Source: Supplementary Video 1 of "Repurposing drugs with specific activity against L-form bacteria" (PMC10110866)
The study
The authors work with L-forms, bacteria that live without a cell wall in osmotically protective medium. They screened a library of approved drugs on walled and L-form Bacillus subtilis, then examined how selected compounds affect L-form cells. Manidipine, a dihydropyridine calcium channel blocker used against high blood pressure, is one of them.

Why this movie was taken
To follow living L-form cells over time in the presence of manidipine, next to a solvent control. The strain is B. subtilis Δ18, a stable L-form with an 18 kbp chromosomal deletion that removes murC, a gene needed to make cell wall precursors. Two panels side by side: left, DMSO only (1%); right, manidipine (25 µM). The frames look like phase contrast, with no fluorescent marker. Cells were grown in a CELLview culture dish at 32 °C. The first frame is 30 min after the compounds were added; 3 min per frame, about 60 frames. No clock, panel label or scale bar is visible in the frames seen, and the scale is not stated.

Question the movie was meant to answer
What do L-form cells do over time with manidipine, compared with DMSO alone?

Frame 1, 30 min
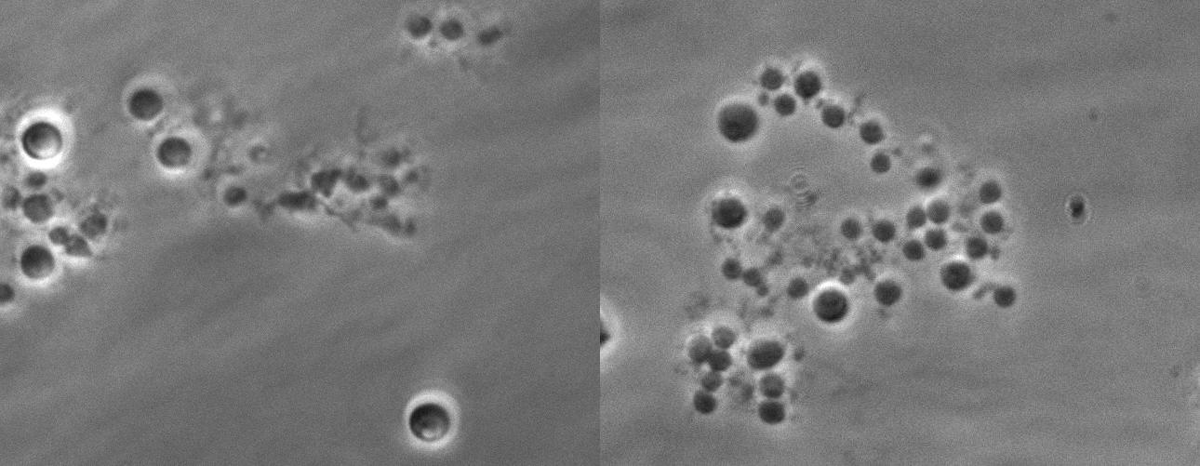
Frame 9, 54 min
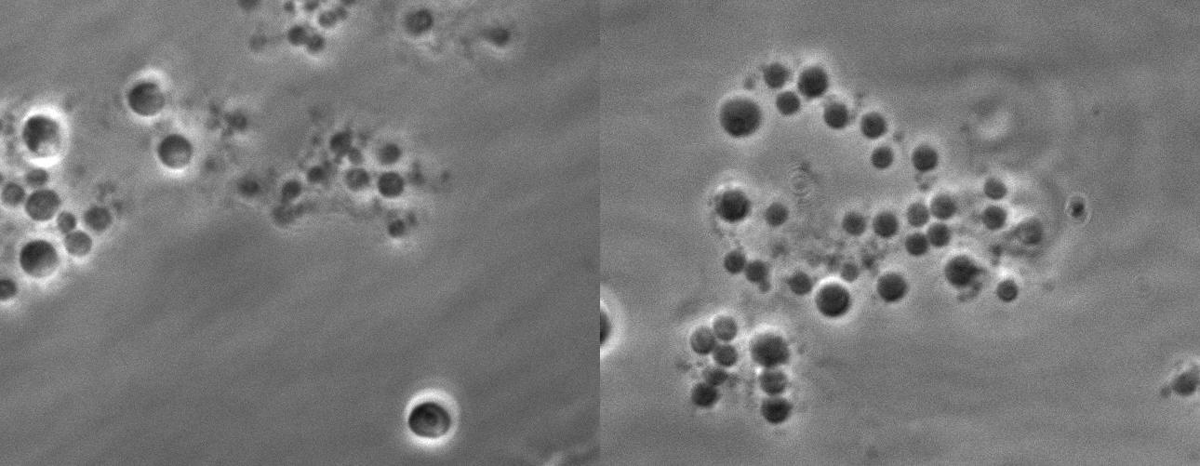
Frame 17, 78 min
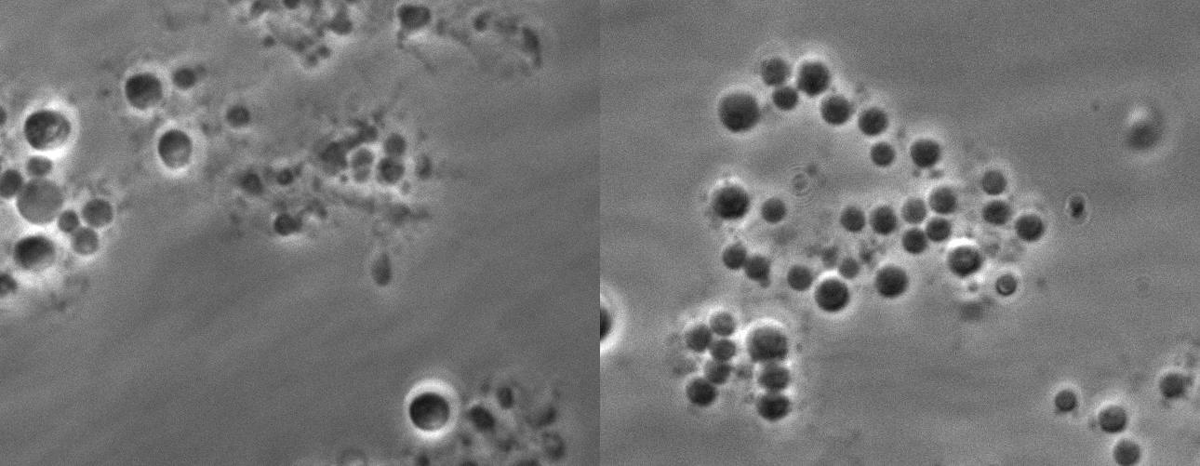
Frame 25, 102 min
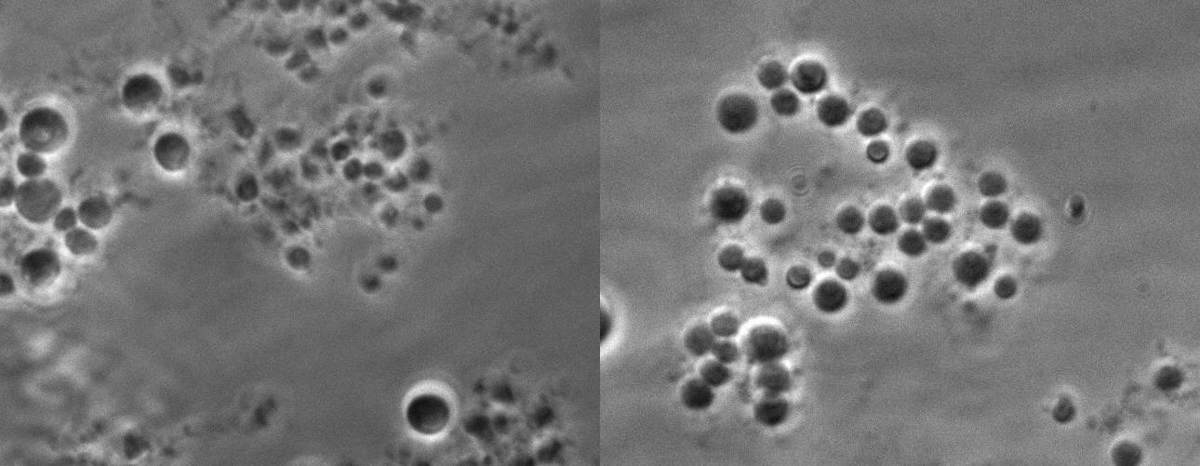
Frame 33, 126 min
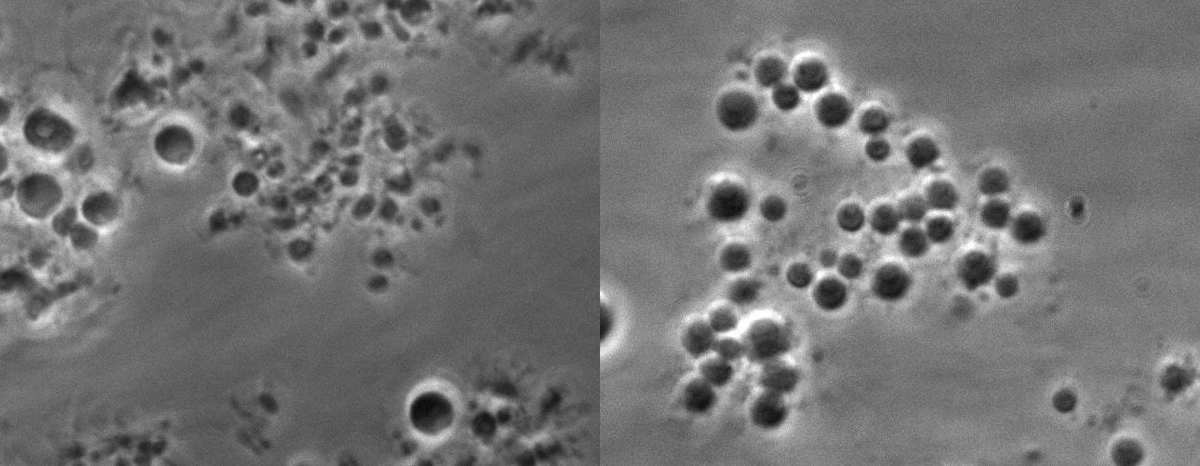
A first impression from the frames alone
Growth is uncoupled from shape change and division under manidipine, and the added surface looks linear rather than accelerating. Seen: nearly all followed cells widen while staying round, and the field gains few bodies, while DMSO cells fragment. The noted median diameters (about 10, 20, 25, 30 and 38% above start at 54, 78, 102, 126 and 150 min), converted to sphere area, give roughly equal area added per interval. Established: bilayers stretch only a few per cent before rupture, and L-form division is driven by surplus membrane. Inference: membrane is still supplied, but volume keeps pace, so no surplus is left to deform. Steady rather than exponential supply could mean that lipid synthesis is capped, or that a finite store is unfolding. Osmotic swelling is an alternative.

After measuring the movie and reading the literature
Drugged wall-less bacteria swell round without dividing
In this one film with manidipine, 26 of 29 measurable wall-less bacteria grew as round balls and no clear division was seen, as the paper reports; the added claim that surface grows at a steady rather than accelerating pace fits the average but fails in one of two cell groups.

L-forms normally multiply by losing their round shape: surplus membrane makes lobes and tubes that pinch off. The first reader saw that with manidipine cells widen while round, and proposed that surface is added steadily because membrane supply is limited. Mass, membrane area and lipid synthesis cannot be measured here, and there is one field per condition.

The widening is real: 26 of 29 measurable cells. Cells 1 and 23 do not widen, nor does partly hidden cell 29. Two trackers agree with the first reader's diameters. As spheres, the growers' area rises 1.95-fold and volume 2.7-fold, or 1.85 and 2.5 after bias correction. No clear division was seen in 34 marked cells; cell 26 is ambiguous. Bodies go from 48 to 49, or 36 to 42 at a stricter threshold, against 35 to 120 or 20 to 79 in DMSO. Outlines are mostly round: 4-13% of isolated larger bodies exceed an aspect ratio of 1.3, against 39-51% in DMSO, though small bodies reach 27% late.

Growth is more likely than swelling, but inferred. Non-widening cells in the same field argue against a bath-wide osmotic or scale effect. Cores do not pale, but non-growing cell 23 darkened about as much, so this is weak. Three large DMSO cells also enlarge while round, so round enlargement is not drug-specific. One DMSO cell enlarged round, then deformed and fragmented.

The linear law is not secure. Pooled area curvature lies below the exponential prediction, but the seven lower-left cells accelerate. The likelihood score across cells has an interval spanning zero, and with four laws allowed linear area is best in one of 26 cells. Relative growth slows in 21 of 26 cells; drug uptake, crowding, focus or lipid limits could all do that. Among growers, larger cells add area faster, against one fixed supply per cell, but this weakens with the non-growers included.

The paper already states the main result: cells enlarge but fail to divide and are almost spherical, with end-point sizes in Figure 3. It blames reduced fluidity blocking scission. What is left is single-cell kinetics and one discrepancy: fluidity-mutant L-forms are described as changing shape before failing to separate, while these cells mostly stay round. An earlier block would explain that, but its cause is untested; an osmotic upshift creating surplus membrane would test it. The surplus-membrane framework is established.

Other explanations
1. Scission block by low fluidity alone (the paper's reading), about 45%. For: Laurdan change and the genetic assay. Against: lobed, unresolved intermediates expected of a pure scission block are not seen in the followed cells apart from ambiguous cell 26. Untested: fluidity in these cells.

2. Surplus membrane never accumulates, by capped lipid supply or suppressed deformation, about 30%, overlapping with 1. For: falling relative rate in 21 of 26 cells. Against: area nearly doubles; absolute rate rises with size among growers; seven lower-left cells accelerate. Untested: lipid synthesis, osmotic upshift.

3. Osmotic swelling or leak, about 10%. Against: 3 of 29 cells do not swell; no plateau by 150 min; cores do not pale, a weak test. A swelling limited to some cells is not excluded.

4. Unfolding of a finite membrane store as main source, about 5%: pooled area shows no saturation to 150 min.

5. Flattening on the dish, about 5%: cores should pale; same weak test.

6. Focus or halo artefact: under 5% for the widening; about 40% as a contributor to the curvature, since lower-left cells have strong halos and lift from focus.

7. Fusion with neighbours or fine debris, under 10%: debris becomes less visible, but no fusion of followed cells was seen.

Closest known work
Nearest, opened: PMC10110866 (the source). Same: enlargement without division, near-spherical cells, manidipine, same strain. Left as new: single-cell kinetics (26 of 29 widening), the slowing of relative growth, the three non-widening cells, and the roundness measured against DMSO. These are measurements, not a new mechanism.

PMC5390494 (opened, passages): review of Mercier 2012 and 2013. bkd fluidity-mutant L-forms grow for a significant time and change shape but do not resolve into progeny; L-form growth is promoted by excess membrane synthesis. Same: growth without division at low fluidity. Differs: filmed drug cells mostly keep a round outline. The two originals did not come up in my searches and were not read.

PMC7434903 (opened, passages): division when area growth exceeds volume growth; area/volume falls as a sphere grows; B. subtilis may regulate membrane synthesis in spheres. Same geometric argument, no drug.

PMC9437589 (opened, passages): walled B. subtilis; surface growth continues at a reduced rate at least 40 min after lipid synthesis is blocked. Differs: walled cells, cerulenin, measured mass.

PMC7582836 (opened, passages): non-dividing bacterial protoplasts enlarge beyond several micrometres.

Abstract only: PMC7590531 (novobiocin limits E. faecalis protoplast enlargement), PMC9673147 (demurilactone A).

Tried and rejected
First tracker's edge score saturated: replaced by a per-angle edge fit; medians agree. Per-cell model choice: a mixture of laws. Pooled curve as proof of linearity: rejected, since the lower-left group accelerates and the cell bootstrap of the likelihood score crosses zero. The 1.2 px correction does not change conclusions. Stopping at frame 25 or 33: curvature interval still spans zero and lies below the exponential prediction. Constrained aspect ratio as proof of roundness: rejected because it could not register large deformation; replaced by an unconstrained outline measure that registers deformed DMSO bodies (touching bodies excluded, detections not independent across frames). Core darkness as proof of growth: downgraded, since non-growing cell 23 darkened by a similar amount. Drift, scale or splice: no lasting jump in frames 1-41; frame 14 is disturbed by a passing body. DMSO cells C1-C6: C4 and C6 tracks unreliable, so rates use C2, C3, C5 only.

